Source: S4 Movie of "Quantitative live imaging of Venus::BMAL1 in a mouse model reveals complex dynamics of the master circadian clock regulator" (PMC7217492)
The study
The authors used CRISPR/Cas9 to make a knock-in mouse in which the endogenous clock transcription factor BMAL1 carries the fluorescent protein Venus at its N-terminus (Venus::BMAL1). They image it in brain slices, cartilage and isolated cells to measure how the protein behaves in living cells.

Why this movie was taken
It follows isolated cells in culture rather than intact tissue. The cells are dispersed primary articular chondrocytes (cartilage cells) from Bmal1 Venus/Venus mice, whose clocks were synchronised with dexamethasone. Yellow is the Venus signal, excited at 514 nm on a confocal microscope at 37°C and 5% CO2. There is a single panel. The printed clock runs from 0 to 47 hours over 480 frames, so about 6 min per frame (inferred). No scale bar is shown, and it is not stated whether 0 hours is the moment of dexamethasone treatment.

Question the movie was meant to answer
How does the Venus::BMAL1 signal in individual, dispersed cells behave over about two days, and how do cells compare with one another?

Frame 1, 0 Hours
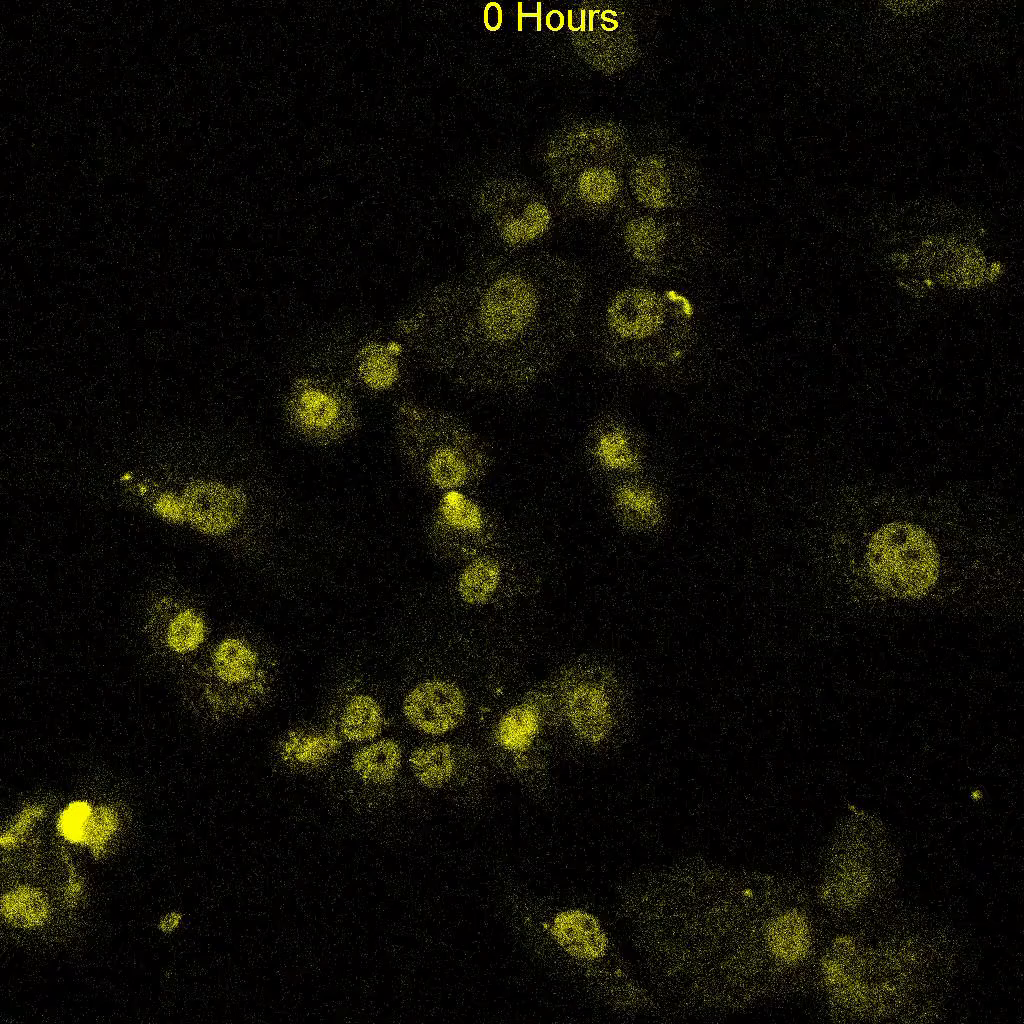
These chondrocytes each run their own circadian clock. In work on other mammalian cells, BMAL1 pairs with CLOCK and binds E-boxes to switch on *Per*, *Cry* and *Rev-erb* genes; PER and CRY then block the pair, while REV-ERB represses *Bmal1* transcription, closing a loop of about 24 hours. Because Venus is fused to BMAL1 made from its own gene, the signal reports how much protein each cell holds and where. Dexamethasone, acting through the glucocorticoid receptor, resets the clocks to a similar phase, so the movie can test whether BMAL1 rises and falls in single dispersed cells, and whether they stay in step.

At the start, most cells already hold BMAL1 in the nucleus, as expected of a DNA-binding factor: nuclei stand out as grainy ovals over a fainter cytoplasm, some of which may be autofluorescence. Dark holes inside many nuclei are probably nucleoli, from which BMAL1 is largely excluded. Nuclear levels differ moderately between cells, which could reflect clock phase, expression level or focal depth; one frame cannot separate these. The few intensely bright, compact bodies outside nuclei, including a saturated sphere beside one cell, are more likely autofluorescent debris or dying cells than BMAL1.

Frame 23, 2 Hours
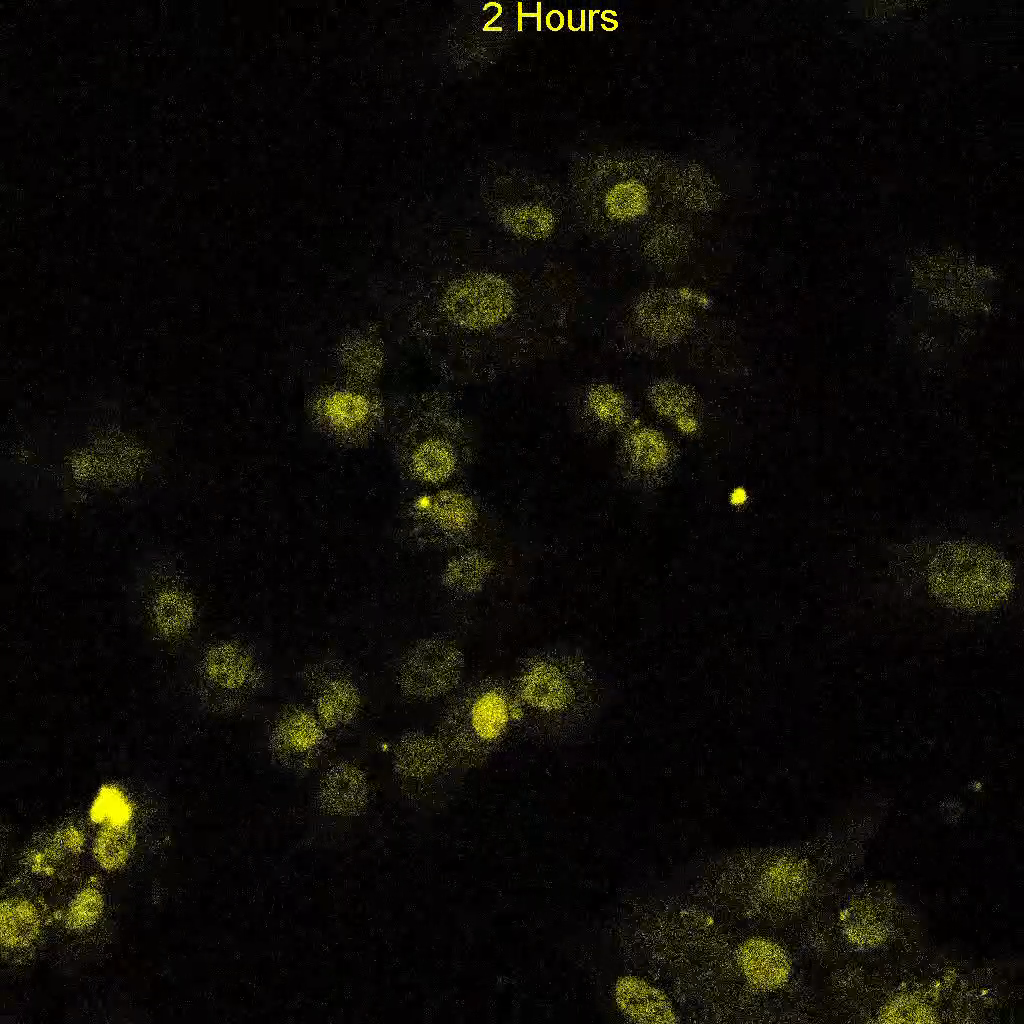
BMAL1 stays concentrated in the nuclei, but its signal falls by about a tenth in most of them over these two hours. The fall is uneven: the broad, flat nuclei at the lower part of the ring fade most and their nucleolar holes blur, while a compact nucleus beside them stays bright.

A synchronised drop in BMAL1 is possible, but one short decline is not yet clock output. The blurred broad nuclei have probably slipped partly out of the focal plane. Nuclear edges across the field stay as sharp as before, however, so a shift of focus shared by all cells is unlikely to explain the whole fall. Bleaching, or cells settling after handling and dexamethasone, could contribute.

The cells are also crawling, so their spacing changes. A third nucleus joins a pair inside the loop of cells, growing within about half an hour from a faint haze to the brightest of the three. With no mitotic figure seen, it probably moved into focus rather than arising by division. The saturated body stays intense as nuclei fade, which fits debris or a dying cell better than BMAL1.

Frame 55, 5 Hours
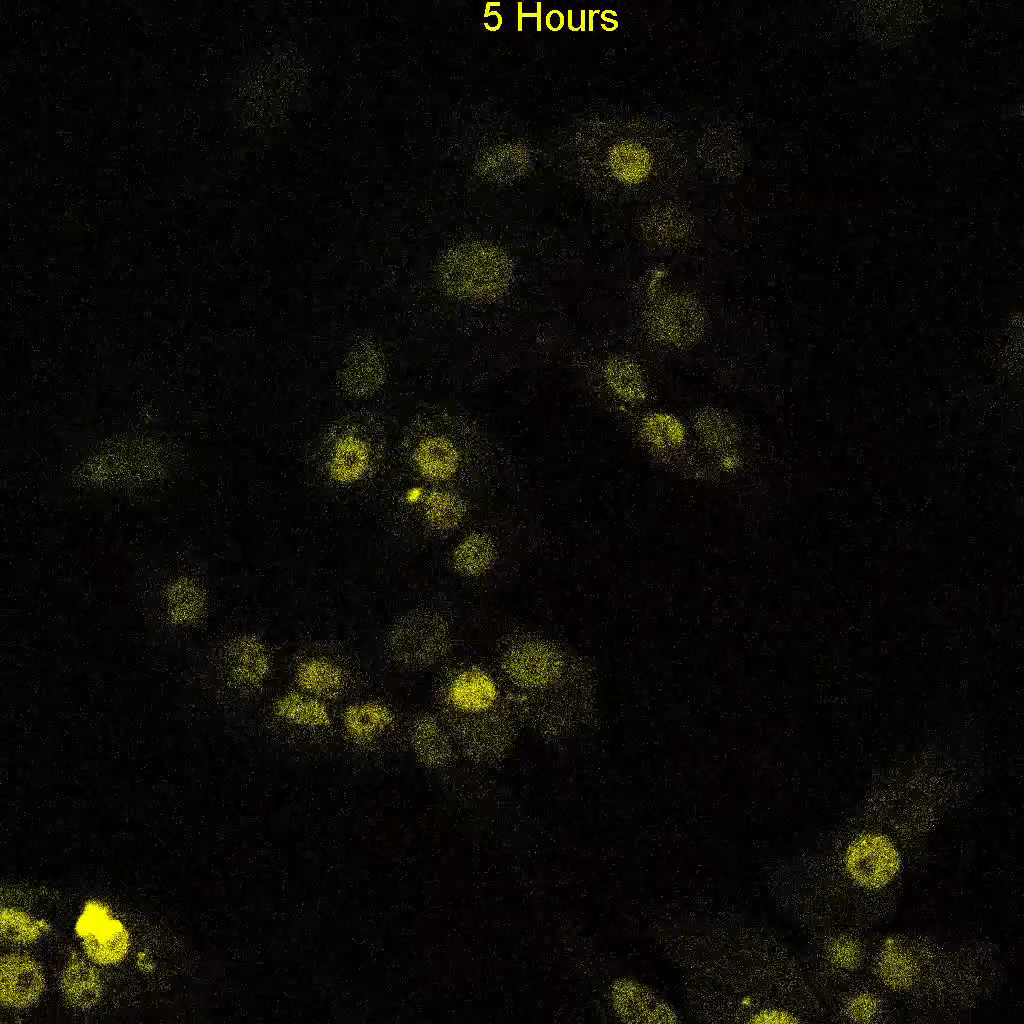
BMAL1 stays nuclear while the chondrocytes rearrange, and its modest fall continues: most nuclei lose a little under a tenth of their signal. The lowest cell of the ring moves up among its neighbours, and its broad, faint nucleus becomes smaller and brighter, with a clear nucleolar hole. A rounding nucleus can pack the same protein into less area, so this need not mean new BMAL1. The large, flat nucleus nearby stays faint, while the compact one beside it stays bright, so nuclear shape and height probably explain part of the cell-to-cell difference.

Crisp nucleolar holes in several nuclei again argue against a field-wide focal shift; height changes in single cells, bleaching or a real decline remain possible.

Neighbouring groups travel in different directions, indicating migration rather than stage drift. The isolated bright body vanishes early, as loose debris would, whereas the saturated body travels with its adjacent cell, so it is probably attached.

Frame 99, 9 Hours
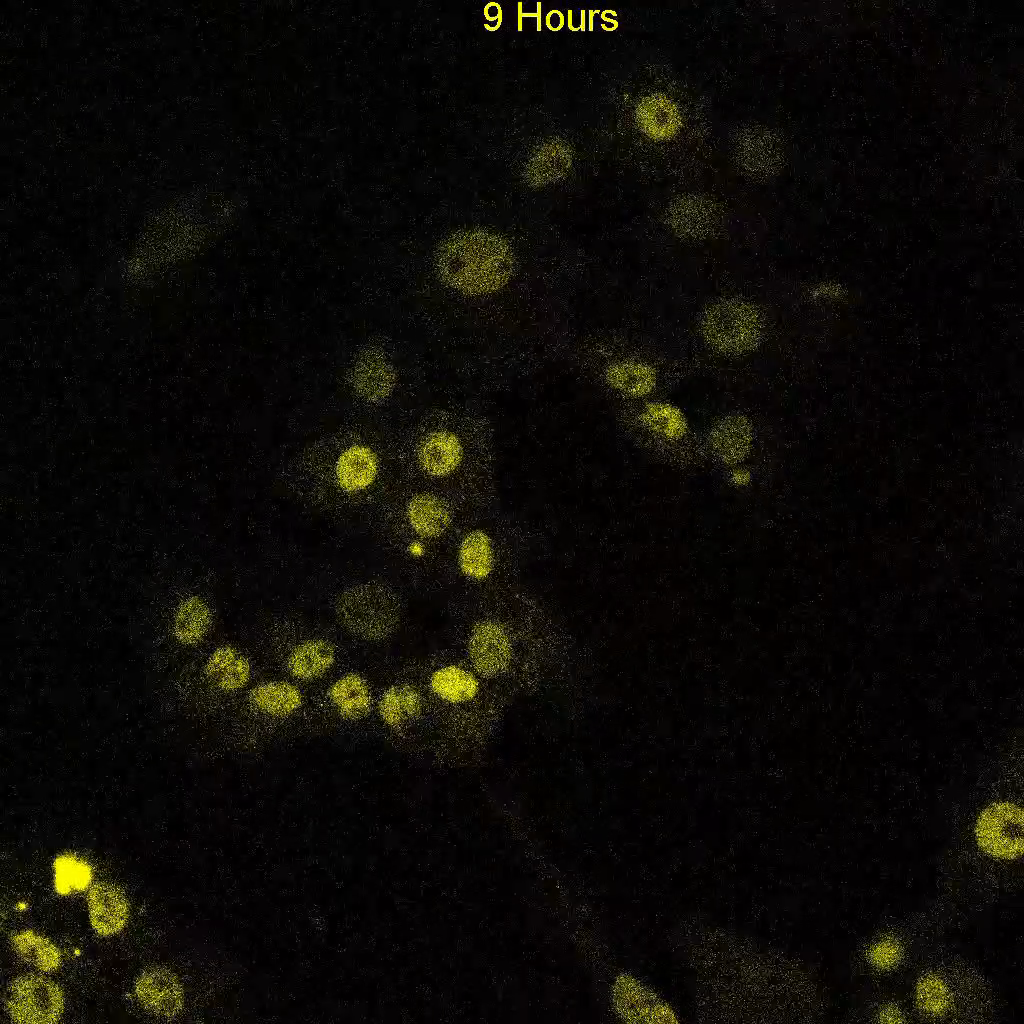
BMAL1 now rises together across the population: about nine in ten tracked nuclei gain signal, typically by a quarter. The climb starts near 5 hours and has not clearly stopped by 9 hours. Bleaching cannot raise signal, so it was probably not the main cause of the earlier dimming. New BMAL1 accumulating in step after dexamethasone would fit, and it is the simplest reading, because nuclear edges are no sharper on average than before. Better focus probably helps only in some cells, such as the formerly hazy nuclei of the lower ring, which become more distinct with clearer nucleolar holes. One rise cannot establish a circadian rhythm.

The ranking of cells largely persists: the compact ring nucleus stays brightest and the large, flat one inside the ring stays faint. That suggests lasting differences in BMAL1 concentration or nuclear thickness on top of the shared change.

The chondrocytes keep migrating. The ring tightens, while the bright cell at lower right travels outward. The saturated body separates from the nucleus it overlapped, so my earlier inference of attachment is weaker.

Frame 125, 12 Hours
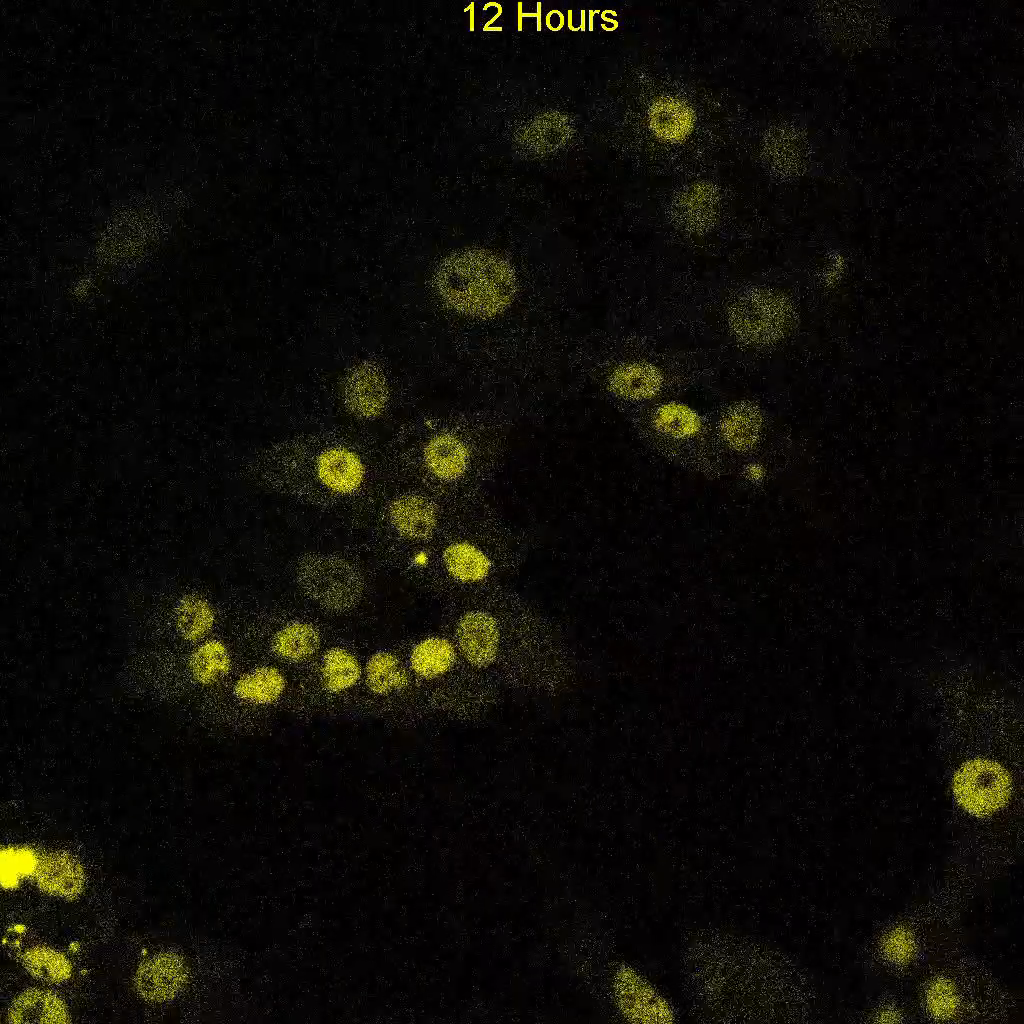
BMAL1 keeps rising in most nuclei, but more slowly: four in five gain, by about 7%, and the increase has nearly stopped by 12 hours. The shared rise that began near 5 hours is therefore levelling towards a plateau, though a peak cannot be placed until the signal falls.

Individual cells still diverge. Several lower-ring nuclei and one on the ring's right side become brighter, while a nucleus near the top flattens and dims. These paired changes in shape and signal suggest that nuclear thickness and focus add to any shared gain. The compact ring nucleus now barely exceeds its neighbours, so its lead was less fixed than I implied; the large flat one stays faint.

The ring's lower edge draws inward as a thin process reaching toward the cell below disappears, probably retracting or detaching as the group migrates. The saturated body and adjacent nucleus travel together, their alignment rotating, which makes attachment plausible again. Bright granules near neighbouring nuclei are probably debris or lysosomes, not BMAL1.

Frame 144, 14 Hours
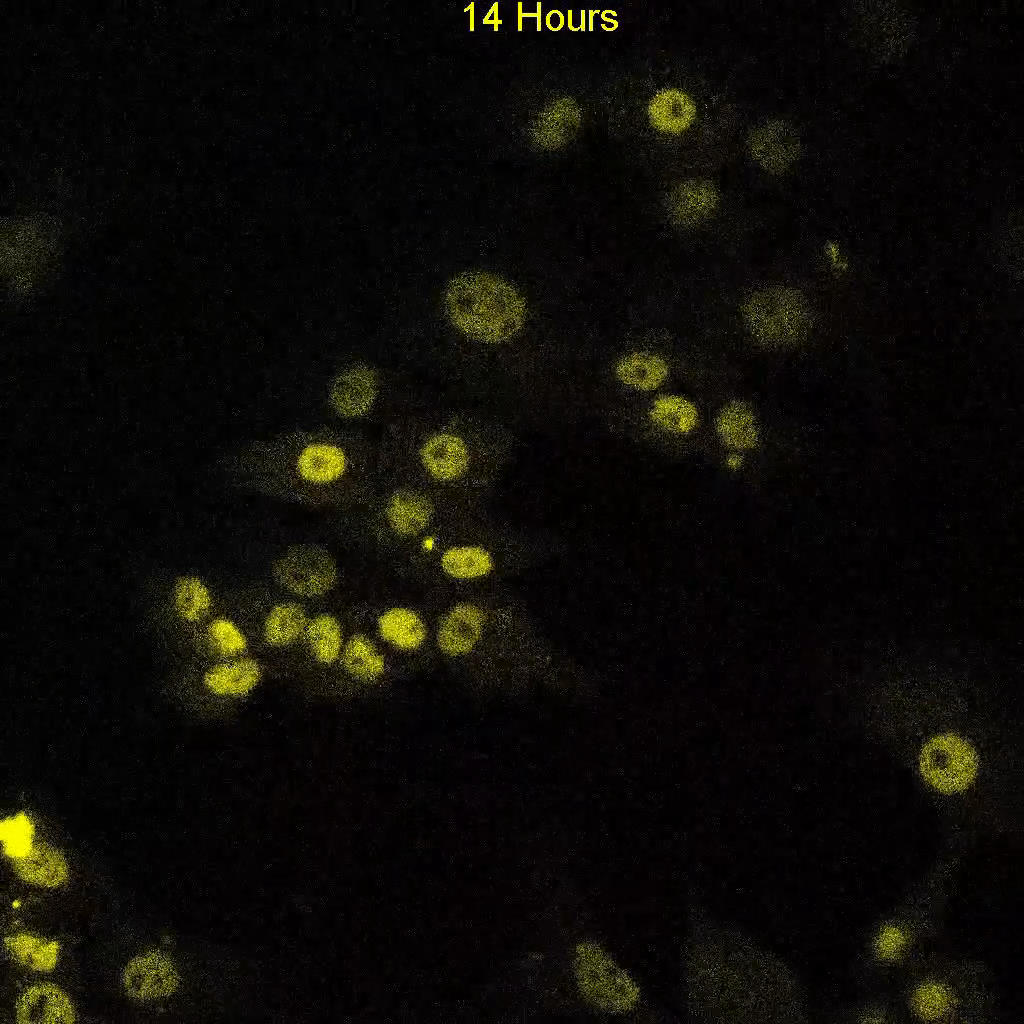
BMAL1 stays near its plateau in most nuclei: no shared rise or fall exceeds the flicker, and many nucleolar holes remain visible. Two more flat hours neither locate a peak nor rule out a slow or low-amplitude rhythm.

The clearest activity is migration. The lower ring cells move up and to one side together and crowd at its left end, where two nuclei press close. One of these narrows and becomes more uniformly bright, while the compact nucleus on the ring's right side elongates yet stays bright. Crowding and cell traction probably deform these nuclei, so the first one's brightening may reflect packing or height rather than new BMAL1.

The faint, solitary cell at upper left travels much farther than the grouped cells, mostly in the second half, perhaps because fewer neighbours restrain it. The bright lower-right cell now moves back inward, so its earlier outward course was not persistent. The saturated body swings around its adjacent nucleus but stays with it, supporting attachment.

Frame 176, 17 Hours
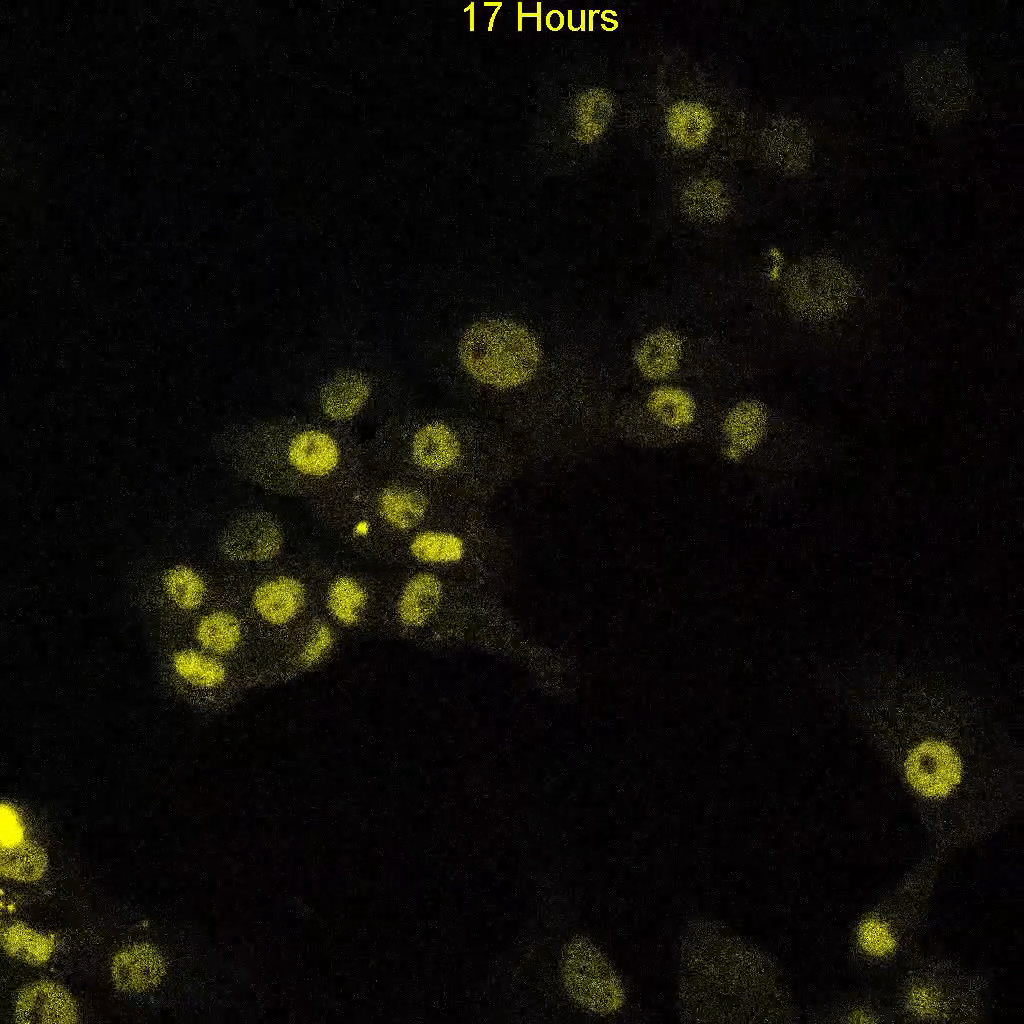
BMAL1 stays nuclear and close to its plateau. Several lower-ring nuclei end slightly dimmer while others hold steady, so there is still no shared fall that would mark a clock phase.

Shape again tracks signal. The squeezed, uniformly bright nucleus at the ring's left end rounds up as its neighbours separate, dims and shows dark holes again. That reversal supports my earlier reading that packing or height, rather than new BMAL1, caused its brightening.

Migration now complicates following single cells. Two neighbouring lower-ring nuclei converge, overlap and finally read as one; probably one cell slid over the other or out of the focal plane, as nothing shows nuclear fusion. The lowest nucleus is flattened into a narrow shape along the group's smooth, concave edge, which suggests a margin under contractile tension. The cell at the ring's lower right trails a tapering process as its nucleus moves inward, like a retracting tail. The solitary upper-left cell disappears early, probably by leaving the field.

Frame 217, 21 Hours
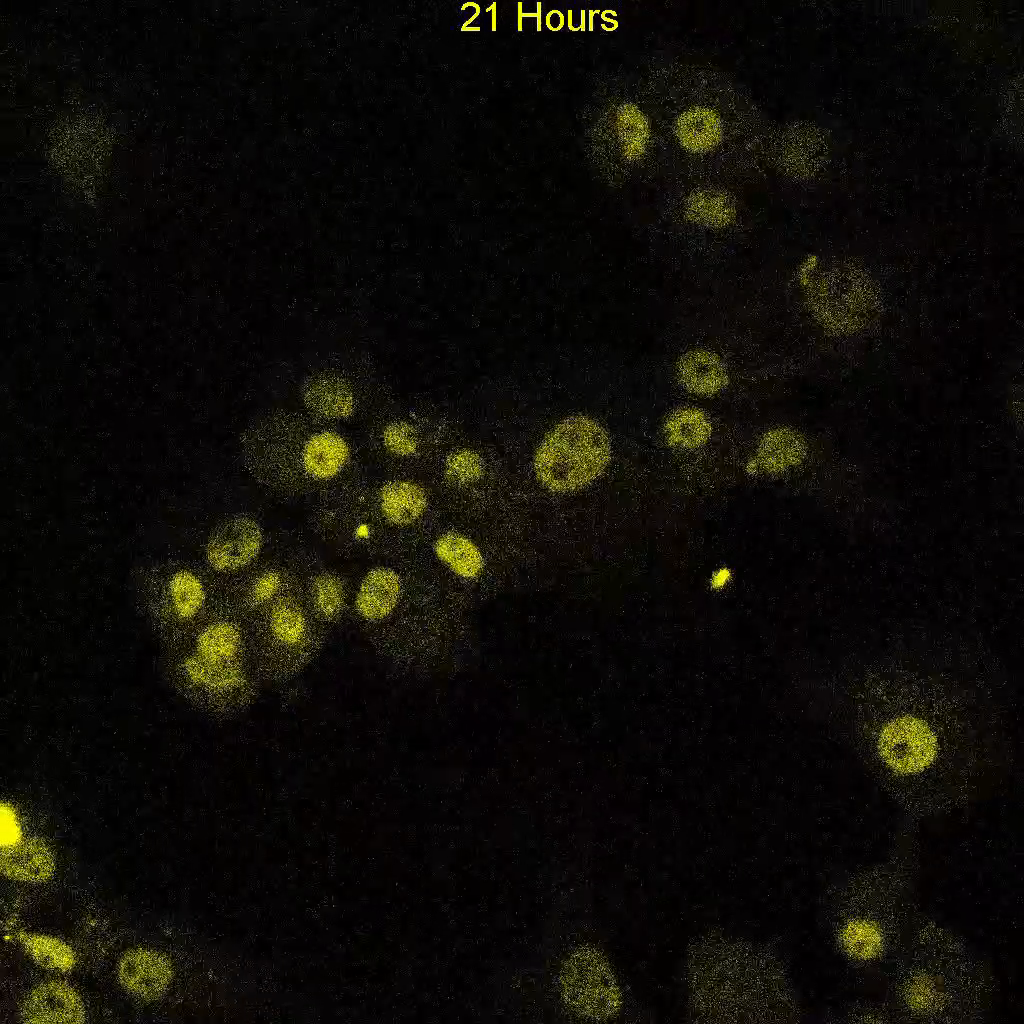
One chondrocyte in the upper ring divides, the first clear mitosis in this movie. Its nucleus is intact until just after 19 hours. Within about 12 minutes BMAL1 fills a large, rounded cell with no nuclear outline, at less than half its former nuclear brightness, as expected once the nuclear envelope breaks down. Two diffuse cells follow before 20 hours, then two small nuclei regain signal from about 20.7 hours as the cells move apart. BMAL1 is thus probably dispersed and shared between daughters rather than wholly destroyed, then reimported as new envelopes form. By the end the daughters hold nearly nine-tenths of their mother's nuclear concentration and are still filling, so division can dip a single-cell trace for two to three hours without any clock signal.

Elsewhere BMAL1 stays nuclear: some nuclei gain and others dim, with no shared trend. In the lower ring, the two nuclei that had merged into one outline slide apart again, without any dispersal of BMAL1, as expected of overlapping cells.

The tapering process at the lower ring persists to about 20 hours, then withdraws, supporting tail retraction. The largest nucleus of the field, a bright one from the upper group and not the faint, flat one in the ring, travels down toward the former gap.

